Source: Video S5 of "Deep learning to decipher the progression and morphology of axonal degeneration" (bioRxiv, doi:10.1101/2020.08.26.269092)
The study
The authors grow primary cortical neurons from embryonic day 14 CD1 mice in a microfluidic device, where axons pass through microgrooves into a compartment separate from the cell bodies. They expose the axons to hemin, a product of red blood cell breakdown used to model hemorrhagic stroke in vitro, and follow axon shape over time.

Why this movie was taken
It is one of several close-up examples used to examine how individual axons behave under hemin. Axons received 200 µM hemin. Left panel: label-free phase contrast. Right panel: segmentation of the same field by a trained neural network (EntireAxon CNN), which assigns each pixel to a class: background (black), axon (dark grey), axonal swelling (intermediate grey) or axonal fragment (light grey). These labels are automatic predictions. Frames are 30 min apart; the printed clock runs from 2.0 to 24.0 hours, presumably counted from hemin addition. Scale bar 20 µm.

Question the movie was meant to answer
Does the morphology of hemin-exposed axons change over the recording, and if so how, when and where along the axons?

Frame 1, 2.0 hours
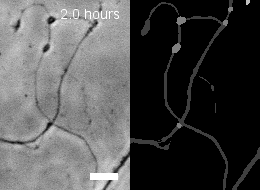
These are cortical axons from embryonic mouse neurons, cut off from view of their cell bodies, which lie across the microgrooves in another compartment. An axon makes little of its own protein, so it normally depends on microtubule tracks along which motors carry mitochondria, vesicles and proteins out from the cell body and back, powered by local ATP. Hemin, released when blood breaks down, carries redox-active iron; in other work it drives oxidative damage, which could impair mitochondria, calcium control and the cytoskeleton. The experiment asks whether axons exposed to 200 µM hemin swell, break up or hold their shape.

At 2 hours the axons are still largely continuous: phase contrast shows thin, smooth processes that meet at a crossing or branch point, and the network labels nearly all their length as axon. One slender axon already carries two compact, phase-dense swellings, and the network marks smaller ones at the junction and along the thicker neighbour. Such beads may be stalled cargo or local loss of volume control, but without a pre-hemin frame they could also predate treatment, or be normal varicosities. The dark ending of the slender process could be a growth cone or a terminal bulb. Fragment label is confined to one spot at the field's edge, so disintegration is not evident here.

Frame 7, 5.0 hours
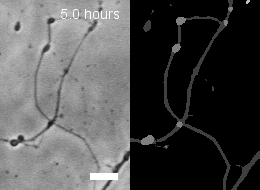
The axons change locally while the main shafts stay continuous. The dark ending of the fine loop keeps altering its outline until 3.5 hours, its centre shifting about 3 µm, as a growth cone still exploring would. By 5 hours it has drawn back to its old place and rounded into a compact oval, so its motility has probably stopped, perhaps as actin turnover or ATP fails. The loop behind it becomes barely traceable from 3.5 hours, but faint stretches remain, so whether that link is cut cannot yet be judged. The network still calls the ending axon.

The axon beyond the junction is a small bundle: its strands part beside the junction at 3 to 3.5 hours and lie together again by 4. Further along, a round, phase-dense swelling, abrupt by 3.5 hours, drifts about 4 µm toward the junction. A second enters view at 4.5 hours and covers about 8 µm to lie beside it by 5, probably sliding along the shaft, as swellings also do on another hemin-treated axon filmed in this study. The shaft there looks thinner, so axoplasm may be draining into beads as cytoskeletal support weakens, though one strand could also have retracted. The two older swellings persist with little change, so damage is patchy.

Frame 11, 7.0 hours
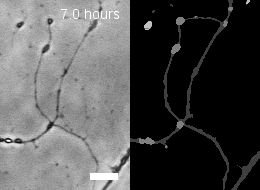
Local volume control and shaft integrity keep failing in the axon beyond the junction. Its two round swellings sit side by side through 6 hours, are drawn into line with the shaft by 6.5, and by 7 are separate, elongated beads with a third at the field's edge. Shaft tension, or redistribution of axoplasm, probably realigned them. The pale centre of one may mean swollen, diluted cytoplasm or a vacuole, but other beads also look hollow at 7 hours, so a focus shift could contribute. The fine side strand beneath them loses its link to the swelling by 6 hours, leaving a short spur: a thin process fails before a main shaft.

The fine loop can be traced again along most of its length at 6 to 6.5 hours, then is reduced to a few dots by 7. It had therefore thinned rather than broken, with focus perhaps hiding it, and the rounded ending is isolated only now. The network moves that ending from axon through swelling to fragment label over these same hours.

By 7 hours the long axons look thinner and more uneven, consistent with early cytoskeletal weakening, yet remain continuous. The thick bundle carries a thickened, pale-centred stretch from about 5.5 hours, so it too is swelling locally.

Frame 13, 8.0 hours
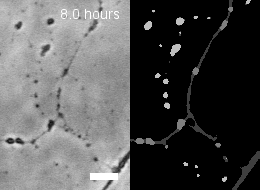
The slender axon has disintegrated along its whole visible length, the step from swelling to fragmentation. Continuous at 7 hours, by 7.5 it is a row of separate droplets on its former path. Its two old swellings stay put as isolated, irregular remnants, so it broke up in place rather than retracting. The branch leaving the far side of the junction beads and gaps in the same half hour, perhaps because it is the same axon crossing over.

The thicker neighbour is hit at the same moment: it becomes beaded, with faint gaps just below its lower swelling and near the junction, though the network still labels most of it as axon. The junction itself opens. Its swelling stays with the axon beyond, while the neighbour's lower end, now a small bead, sits apart and is joined to the far branch by fine strands. The fibres probably lost the tension or adhesion that held them together. Little changes from 7.5 to 8 hours, and the sampling is too coarse to show a direction of spread.

Such a slow prelude and shared collapse suggests a threshold. In injured sensory axons SARM1 causes ATP loss, then calcium entry and membrane failure before fragmentation (PMC8612704), and in crushed optic nerve calpain inhibition limits fragmentation (PMC5109185); whether hemin acts this way is untested here. The pale bead has turned dark, weakening my vacuole reading. The thick bundle nearby remains continuous.

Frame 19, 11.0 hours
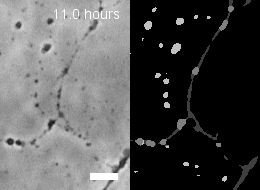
The collapsed axons have mostly entered a slow phase: without an intact cytoskeleton or continuous membrane tube, their pieces persist and gradually become more compact. The slender axon's droplets hardly move over three hours, while its larger irregular remnants round up, probably because membrane tension now sets their shape. They stay where they were, so they are probably still stuck to the substrate, and nothing visibly clears them. One droplet beyond the far branch does fade by 9.5 hours, either by partial lysis or by lifting off.

The thicker neighbour, beaded since 7.5 hours, goes on failing gradually. Its thin stretch between two swellings becomes a dotted line, and the network opens a gap there from about 9.5 hours. The two round swellings beyond the junction pinch apart as the neck between them thins, without moving away from each other. Swellings thus outlast the shafts between them.

The thick bundle, already uneven and pale-centred, gains a rounded bulge by 9 hours that persists. Its tapered lower end, dense until 9 hours, begins to fade from about 9.5 and has lost roughly 40 per cent of its dark extent by 11. Damage is therefore reaching the bundle soon after the thin axons collapsed, which the network, still labelling the bundle axon, mostly misses.

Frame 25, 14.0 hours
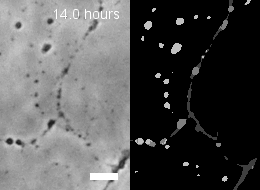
The thicker neighbour is passing from a beaded axon to a disconnected one. It beaded in the same half hour as the slender axon broke up, but its thin stretches are being lost over hours. The dotted stretch between its two swellings loses more material, and the network adds a few fragment spots there by 13.5 to 14 hours. Below the lower swelling the network opens a gap at 13 hours and keeps it, although phase contrast has shown a faint gap there since 7.5. The swellings hardly move, so the thin membrane and cytoskeletal links are probably dissolving in place rather than the axon retracting.

Beyond the junction, the link to the next swelling thins and parts by about 13 hours, leaving a spur. The two round swellings there, largely unchanged in shape, are mostly relabelled fragments only at 14 hours. This fits swellings becoming fragments by losing their shaft, but one frame could be classifier flicker.

The thick bundle keeps deteriorating: it looks lumpier, and its tapered lower end thins to a faint thread by 14 hours, while the network still labels much of the main part as axon. The older droplets persist uncleared.

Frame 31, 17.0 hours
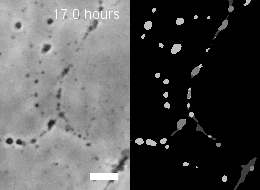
The thicker neighbour has now lost its continuity, by slow dissolution of its thinnest links. Between its two swellings the dotted stretch keeps emptying until, from about 15.5 hours, only a speck remains in the gap and the lower swelling carries a short tail pointing into it. Most of the missing material probably lysed or detached, though some may have recoiled into that tail. The swellings themselves stay in place, again arguing against wholesale retraction.

Between the lower swelling and the junction, the network relabels parts of the axon as swelling from 14.5 to 15.5 hours, then as separate fragments by 16.5 to 17. Phase contrast has shown beads there since 7.5 hours, changing little, so the labels trail the physical beading by hours.

The two round swellings beyond the junction remain classed as fragments, so their switch at 14 hours was not flicker. The thick bundle puts out a rounded bleb on one side, small at 15 hours and distinct by 16 to 17, which the network also marks as swelling. Membrane probably lifts off a weakened cytoskeleton there. Older droplets mostly persist.

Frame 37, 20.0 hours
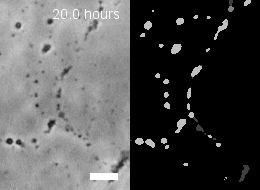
The thicker neighbour is now a chain of isolated remnants, and the thin axons change mainly by losing their last attachments. The swelling just beyond the junction keeps its thin spur until 18.5 hours; by 19 the spur is gone and a short hooked tail projects from the swelling instead. Its tip probably lost adhesion and membrane tension drew it in, though part may have dissolved. This is local recoil of a remnant, not retraction of an axon, since the swelling itself stays put.

The network relabels this swelling and the neighbour's upper one as fragments by about 18 hours, and the lower one by 19.5. Their bodies change little, so the labels again lag behind the loss of connecting shaft.

The thick bundle loses its side bleb abruptly between 17.5 and 18 hours, with no remnant beside it; the bleb probably burst, though it could have detached or been drawn back. The last faint thread of the bundle's tapered lower end, already mostly gone, disappears by about 20. Its label shrinks abruptly at 18.5 hours, yet dense, lumpy material remains in the main part, so the network overstates the loss there. Older droplets persist.

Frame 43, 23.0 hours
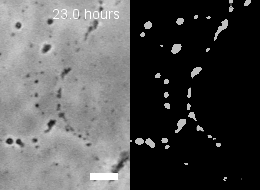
The axons have reached a nearly static end state: over three hours phase contrast shows almost no change in the position, size or shape of their remnants, and no regrowth. With the connecting shafts gone, little tension or transport is left to move anything, and the pieces probably stay stuck to the substrate. Nothing visibly engulfs them, perhaps because this axon compartment holds few phagocytic cells.

What changes is mainly the classification. The branch beyond the junction was already a row of beads at 20 hours, yet the network turns its remaining axon label into fragments only between 21 and 22.5 hours. The swelling and shaft piece at the upper edge are relabelled from about 22 hours. These switches again trail the physical breakup.

The thick bundle is the exception: its axon label disappears by 21.5 hours although dense, lumpy material persists almost unchanged. The network has lost it to background, so the absence of axon label by 22.5 hours overstates the damage there; whether the bundle is still functional cannot be judged.

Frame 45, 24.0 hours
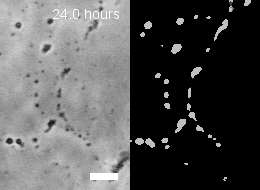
The axons stay in their end state through the last hour. The remnants of the slender axon, its thicker neighbour and the branch beyond the junction hold their places and shapes, with no rejoining, regrowth or visible clearance. The thick bundle also persists as dense, lumpy material, although the network gives it no axon label. At the upper edge, a few pixels of one remnant revert from fragment to another class without a matching change in phase contrast, so my relabelling from 22 hours there is less secure than I implied.

Over the whole recording, the morphology does change. Local swellings come first; then, within one half hour, the slender axon collapses, its neighbour beads and their junction opens. The neighbour goes on to lose its thin links over about ten hours. Swellings outlast the shafts between them. The bundle swells, loses its lower end from about 10 hours and sheds or bursts a bleb, but its main part persists. The different speeds probably reflect local reserves of energy and cytoskeletal support. This field has no untreated axons, but those in the study's vehicle recording stay continuous and keep extending over the same hours, which makes hemin the likely cause.

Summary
Axons depend on motor-driven supply along microtubules and on local ATP, which holds ion balance and shape. Their cell bodies lie outside this view. At 2 hours the axons are largely continuous, though the slender one already carries two swellings. A growth cone-like ending moves until 3.5 hours and then rounds up; the fine loop feeding it fades but is lost only by 7. Round swellings appear beyond the junction between 3.5 and 5 hours and realign with the shaft by 7. Between 7 and 7.5 hours the slender axon breaks into droplets, the far branch and the thicker neighbour bead, and the junction opens. The neighbour then loses its thin links until about 17 hours, with last attachments parting by about 20. The thick bundle swells from about 5.5 hours, loses its lower end mainly between 9.5 and 14, and forms a bleb that vanishes at 18, but dense material remains. From 20 to 24 hours the remnants barely move, regrow or clear. Energy failure, calcium entry and cytoskeletal breakdown probably drive this, but none was measured.

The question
Yes, morphology changes: axons swell locally, then lose continuity and fragment in place, which the authors call granular degeneration. The 2- and 7-hour frames show continuous axons with swellings; the 7.5-hour frame shows abrupt, shared breakup. The 14- and 20-hour frames show the neighbour's gradual loss of thin stretches between swellings, and the 24-hour frame the end state. The movie answers how, when and where for these few axons. It has no untreated control or pre-treatment frame, but in the study's vehicle movie axons carry swellings too, yet stay continuous and extend, with almost no fragment label. Swellings alone are therefore weak evidence of damage; fragmentation is the clearer hemin effect. Network labels often trail the physical breakup and lose the persisting bundle, so phase contrast is the better guide to timing.

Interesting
1. Neighbouring axons in the same medium are hit within the same half hour, but one is fully fragmented at once and the other takes about ten hours. The trigger may be shared, while calibre, energy reserve or SARM1 activation sets how far each goes. The timing is clear; its cause is a guess. Imaging every minute with calcium and ATP sensors, with and without SARM1, would test it.

2. Swellings outlast the shafts joining them and, after 7.5 hours, stay put. They may trap organelles and retain membrane and adhesion while thin links lose their cytoskeleton. I am confident of the pattern, less of the mechanism. Labelled mitochondria, tubulin and membrane, plus a dye for membrane permeability, would show what persists and whether it is sealed.

3. The thick bundle keeps dense material longest, although its thin lower end fades from about 10 hours and a bleb disappears within half an hour. Bundling may limit exposure or provide mutual support, but dead material could simply stay attached. Confidence is low, with one bundle. Comparing many single and bundled axons, using ATP and transport reporters, would separate survival from persistence.

